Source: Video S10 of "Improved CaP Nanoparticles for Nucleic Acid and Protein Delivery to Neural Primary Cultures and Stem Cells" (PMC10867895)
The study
The authors develop a two-step calcium phosphate nanoparticle method, "teleofection", to deliver nucleic acids and proteins into primary neurons and neural stem cells, and test its uses.

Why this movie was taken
It is one of three examples ("type 1") of a spine and an axon from different neurons in one live culture. Primary cortical neurons (rat or mouse; not stated for this movie) were transfected serially with GFP and mCherry plasmids driven by the Syn promoter, so that most transfected cells carry one colour. Green (GFP) fills the neuron bearing the dendritic spine; red (mCherry) fills the axon; yellow is overlap in the image. Single panel, confocal, 63x oil, Z-stack projections, at day in vitro 25 or 65. Methods give 2 min between images and 10 h recordings, but the file's 220 frames do not match this exactly. No scale bar or clock is evident; acquisition was about 0.066 µm per pixel, if not resized.

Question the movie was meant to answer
How do the spine and the axon behave relative to each other over time under normal culture conditions?

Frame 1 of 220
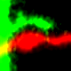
Two cortical neurons meet here. A GFP-filled dendrite sends out a spine, the small protrusion that typically receives an excitatory input, beside an mCherry-filled axon from another cell. Both proteins diffuse through cytoplasm, so they report each partner's shape, not receptors, vesicles or transmission. In other work, actin turnover reshapes spine heads over minutes and lets them extend fine protrusions, while axonal swellings often house vesicles and mitochondria as presynaptic boutons. With each side marked separately, the recording can ask whether spine and axon hold a fixed contact or move relative to each other in undisturbed culture.

At the start, the spine arches away from the shaft and lies alongside a swollen stretch of axon, probably a bouton, with a narrow gap between most of their facing surfaces. From near its tip, the spine appears to extend a faint, thin process to the axon just where the swelling tapers, and the two signals overlap there. This may be a touching filopodium-like extension, though blur and Z-projection cannot prove membrane contact or a synapse. The axon also overlaps the dendritic shaft, where the projection cannot distinguish crossing over or under from touching it. One frame cannot show whether this arrangement is stable.

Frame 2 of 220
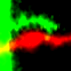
The spine head is remodelling at its tip while keeping its link to the axon. The faint process noted earlier now has a thicker, GFP-filled base tapering toward the axon, and the overlap at its end is stronger, still where the axonal swelling narrows. A second small lobe projects beside it, so the tip looks forked. Cytoplasm has probably filled the process as actin polymerised at the head's edge; in other neurons, spine heads make such changes within minutes. A small tilt or focus change could also bring more of an existing process into the projection, so one interval does not establish growth.

The overlap's recurrence makes a chance noise speckle less likely, but more overlap does not mean a stronger synapse. Dendrite, spine and axonal swelling also shift together, which is probably drift rather than migration, and the gap along most of the swelling persists.

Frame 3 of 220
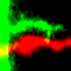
The spine tip keeps its link to the axon while the membrane around it remodels, so attachment and protrusion seem to go on side by side. The process seen filling in the last interval is now a slender finger, set off more clearly from the head, and its overlap with the mCherry axon persists where the swelling tapers. As spine and axon shift together, the overlap goes with them, which favours a lasting association over a passing brush, though projection still cannot prove contact.

The neighbouring lobe reaches farther outward, roughly parallel to the axon, joined to the head by only faint GFP. It is probably an exploratory, actin-driven protrusion with a neck too thin to hold much GFP. The finger's narrowing argues against steady filling of that process; cytoplasm may move in and out, or its angle may change.

The axon also changes outline: its main swelling bulges more toward the dendrite, and a smaller swelling beyond the overlap is more distinct, perhaps from shifting contents or focus.

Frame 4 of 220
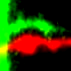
The spine is loosening or thinning its link to the axon, so the attachment looks more changeable than the last note suggested. The slender finger is now a short stub on the head, and only a faint GFP strand beside it reaches a weaker overlap. The process has probably partly withdrawn or lost cytoplasm as its actin core turned over; a tilt out of the brightest plane could look similar, and a membrane tether too thin to hold much GFP could remain.

The axon is reshaping too. Its main swelling extends along the shaft while the smaller one sits closer to it, so the overlap now falls at the smaller swelling's near edge. Unequal shifts like these are not simple drift and may reflect moving cytoplasm or organelles, though mCherry cannot identify the cargo.

The outer lobe has dimmed, while a faint protrusion rises from the head's opposite side. The spine also thins midway, perhaps as cytoplasm redistributes, yet most of the gap to the axon persists.

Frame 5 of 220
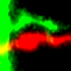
The spine has renewed or kept its link to the axon rather than letting go, so the loosening suggested in the last note now looks temporary at most. The short stub is no longer distinct, but a faint GFP strand runs from the underside of the head to a stronger overlap that reaches into the axon, at the thin stretch between its two swellings. A fine process has probably extended along or over the axon there; pushing into it, as spinules do in other synapses, is possible, but a projection cannot tell these apart. mCherry is also dimmer at this stretch, which makes any overlying GFP easier to see.

Both partners are redistributing volume. The spine's midsection has narrowed to a thin bridge between a fuller part near the dendrite and a slimmer head, continuing the earlier thinning. The axon has thinned beside the dendrite, leaving its main swelling more compact, perhaps as cytoplasm or organelles shift. The gap along most of that swelling remains.

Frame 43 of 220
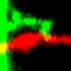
The spine has turned its head onto the axon, replacing a thin, flickering strand with a broader apposition. The strand first kept thinning and thickening at the narrow stretch beside the main swelling. From about frame 13 the head's tip thickened and bent down over the same place, and around frame 34 the overlap abruptly broadened, two to three times wider than the strand had given. The earlier process probably held this site while actin remodelling, perhaps helped by adhesion molecules, drew cytoplasm and membrane toward it. In other work, some spines moved to where their head filopodia had reached (PMC9895827). Sliding or tilting could contribute, and projection still cannot prove a synapse.

The outer lobe, which at first reached far along the axon, has withdrawn to short points, so the spine seems to have kept one branch and given up the other. The head still changes between rounded and column-like shapes, and behind it GFP has become thin and patchy, consistent with a narrow neck. The gap along most of the main swelling remains; the apparent bridge from that swelling to the spine's base in frames 26–27 came with a jolt of the image and was not lasting.

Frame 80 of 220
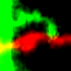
The spine has kept its head on the axon and settled into a clearer division of parts: a compact head at the contact, a thin neck, and a fuller base merging with the dendrite. The patchy GFP behind the head now reads as a continuous, faint arch, supporting the earlier idea of a narrow neck. The contact itself has been less steady than the parts. Over frames 44–53 the head's foot spread along the axon until about two-fifths of the head overlapped it; by now the foot has drawn in and about one-fifth does. Adhesion probably anchors that end while actin turnover spreads and retracts the edge around it, although mCherry is also slightly dimmer beneath the head, which makes overlap harder to see.

The head's outline changes from teardrop to oval, and fine GFP fringes come and go beside the overlap, as if the edge is still probing the axon surface. In frames 54–55 much of the head briefly lost GFP signal, yet it returned at the same site, more like a change of focus than a retraction. The arch lies slightly farther from the main swelling, which keeps its size, so contact remains confined to the head. Persistence favours a stable association, but these fills cannot show a working synapse.

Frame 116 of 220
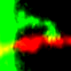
The axon has moved volume toward the spine contact. Over roughly frames 85–95 the main swelling near the dendrite lost about a sixth of its width, while the formerly thin stretch beneath the head thickened by about a quarter, and both changes have held since. The axon farther out barely changed and its total projected area stayed nearly constant, so cytoplasm or organelles have probably redistributed along the axon, as when boutons reshape elsewhere. No vesicles or mitochondria are marked, and a change of tilt could contribute.

The spine head overlaps the axon more than at the last note, about two-fifths of its area, but that only restores the spread seen soon after frame 43. Its foot reaches hardly any farther across the axon, so a fuller axon beneath it may explain much of the gain. The head varies between a column, a rounded knob and the present curved form; at this moment its foot is splayed into several short points, probably actin-driven fringes around an adhesive anchor.

The arch stays clear of the main swelling, so the contact remains confined to the head.

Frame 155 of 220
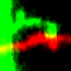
The axon has shifted more of its volume to the site opposite the spine head, so the head now faces a swelling rather than a thin stretch. The transfer seen in the last note held steady and then resumed from about frame 140: the stretch beneath the head thickened over some ten frames, peaked near frame 153 and is now subsiding a little, while the main swelling near the dendrite slimmed. The region beneath the head is now wider than that swelling, which weakens the earlier idea that the head attaches away from a bouton. Mitochondria, vesicle clusters or cytoplasm probably moved along the axon, but the fill cannot identify them or show that the spine caused the shift. Because the contact began gaining volume around frame 90, a bouton slowly reshaping there fits better than a single passing cargo; the sharp far-side point of the last few frames could still be cargo.

The spine head is compact and overlaps about a third of its area, no more than before, so the axon's gain has not deepened the contact. Short points briefly reached deeper over the axon, then gave way to a smoother edge. A narrow, dim neck persists, and GFP now often thins on the base side too, leaving the midsection as a separate pocket in about half of recent frames.

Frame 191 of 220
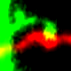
The spine head has gained a deeper overlap with the axon, and the axon now bends around it. From about frame 167 the overlap grew from a band along the head's edge to roughly its lower half, and it has stayed there while the head flattens, rises to a peak and narrows again. Both partners contribute: the axon's near edge has risen toward the spine, while the head's foot reaches slightly farther across. The axon may be growing up around the head, or the head may be pressing into it or tilting over it; projection cannot distinguish these. The foot again carries short points over the axon, consistent with actin-driven probing around a lasting adhesion.

The axon keeps its bulge on the far side below the head, sometimes pointed and now broad, and is thicker there than before. Its persistence weakens the idea of passing cargo and favours a local swelling, perhaps a bouton reshaping opposite the spine, although no presynaptic marker confirms this. The main swelling near the dendrite briefly refilled around frames 167–178 and then thinned again, so volume seems to move both ways along the axon.

Behind the head, the GFP-rich midsection has shortened toward the dendrite, leaving a longer, dim, patchy neck. Cytoplasm has probably moved into the base or head as the neck thinned.

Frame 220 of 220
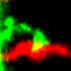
The spine still holds the axon at the end of the recording, and the deep overlap gained earlier has lasted through continual reshaping of both partners. About half of the head has overlapped the axon throughout this stretch, as its form swung between rounded, slanted and now triangular. In this last frame the brightest overlap is a wedge at the corner facing the main swelling, while a short GFP foot reaches the other way along the axon; the head still overlaps by about half, so this is a change of pose rather than a loosening. Local actin turnover around a lasting adhesion would explain it.

The axon is at its thickest here, nearly twice as wide beneath the head as around frame 80. Its far-side bulge is broad but paler than the main swelling, which has refilled slightly since the last note, consistent with contents still moving between them. The head has also filled out.

The neck again carries a GFP-rich bead between two dimmer stretches, now in nearly every frame since about 202, probably a pocket of cytoplasm left as the midsection separated from the base. Dendrite, spine and axon drifted together by about a head's width. The movie supports a durable but motile association; whether it is a working synapse remains untested.

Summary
A GFP-filled spine and an mCherry-filled axon keep a lasting association that grows while both change shape. Early on (frames 1–5), the spine arches beside the axon's main swelling and reaches a narrower stretch by a thin, variable process. Its head bends onto that site from about frame 13, and the overlap broadens abruptly near frame 34, while a second, outer lobe is withdrawn. The overlap spreads (frames 44–53), partly draws in by frame 80, and recovers. The axon meanwhile moves volume toward the contact in steps: near frames 85–95, and again from about frame 140, its main swelling thins and the stretch beneath the head thickens, nearly doubling in width by the end. From about frame 167 the overlap deepens from about a third to half of the head and stays there to frame 220. Actin turnover around an adhesive anchor probably lets the head move without letting go, while cytoplasm or organelles shift in the axon; neither is labelled. The kymograph's final loss of signal reflects drift away from the fixed line. At the stated 2 min interval the movie would span about 7.3 h, but that timing is unconfirmed.

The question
The movie answers the question partly. In this pair, the spine and axon stay associated rather than meeting and parting, and the association changes from a thin, variable link (frames 1 and 4) to a broad one (from about frame 34), then a deep one (from about frame 167) that persists to the end. Some overlap is present in every frame. The whole group wobbles with a regular period of about 3.5 frames, which explains much of the kymograph's rapid striping, but the overlap does not follow that rhythm. In the two companion movies the overlap, as a share of GFP area, changes little or falls slightly, so the growth seen here is not a general drift of the method, nor a rule for all pairs. Projection cannot prove membrane contact, and no synaptic marker or activity was recorded.

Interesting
1. The spine's thin process reaches the axon before its head settles there (frames 1–43). The process may select the contact site. Order: fairly sure; cause: unsure. Super-resolution imaging with an actin reporter, plus local actin disruption, could test this.

2. The axon thickens opposite the head in steps while its main swelling thins (about frames 85–95, then from about 140), after the broad overlap forms and before it deepens. A bouton may be moving or growing there, or a mitochondrion may have stopped; tilt is also possible. Fairly sure of the shift and its order, unsure that the spine induced it. Tagged synaptophysin and mitochondria, with PSD-95 in the spine, could identify it, and many pairs would show whether the order repeats.

3. The spine's base carries a second knob pointing away from this axon (frames 1, 43, 155 and 220). This may be a branched spine whose other arm meets an unlabelled axon, or a neighbouring spine seen in projection. Persistence: fairly sure; identity: unsure. Correlative electron microscopy would show its origin and any partner.

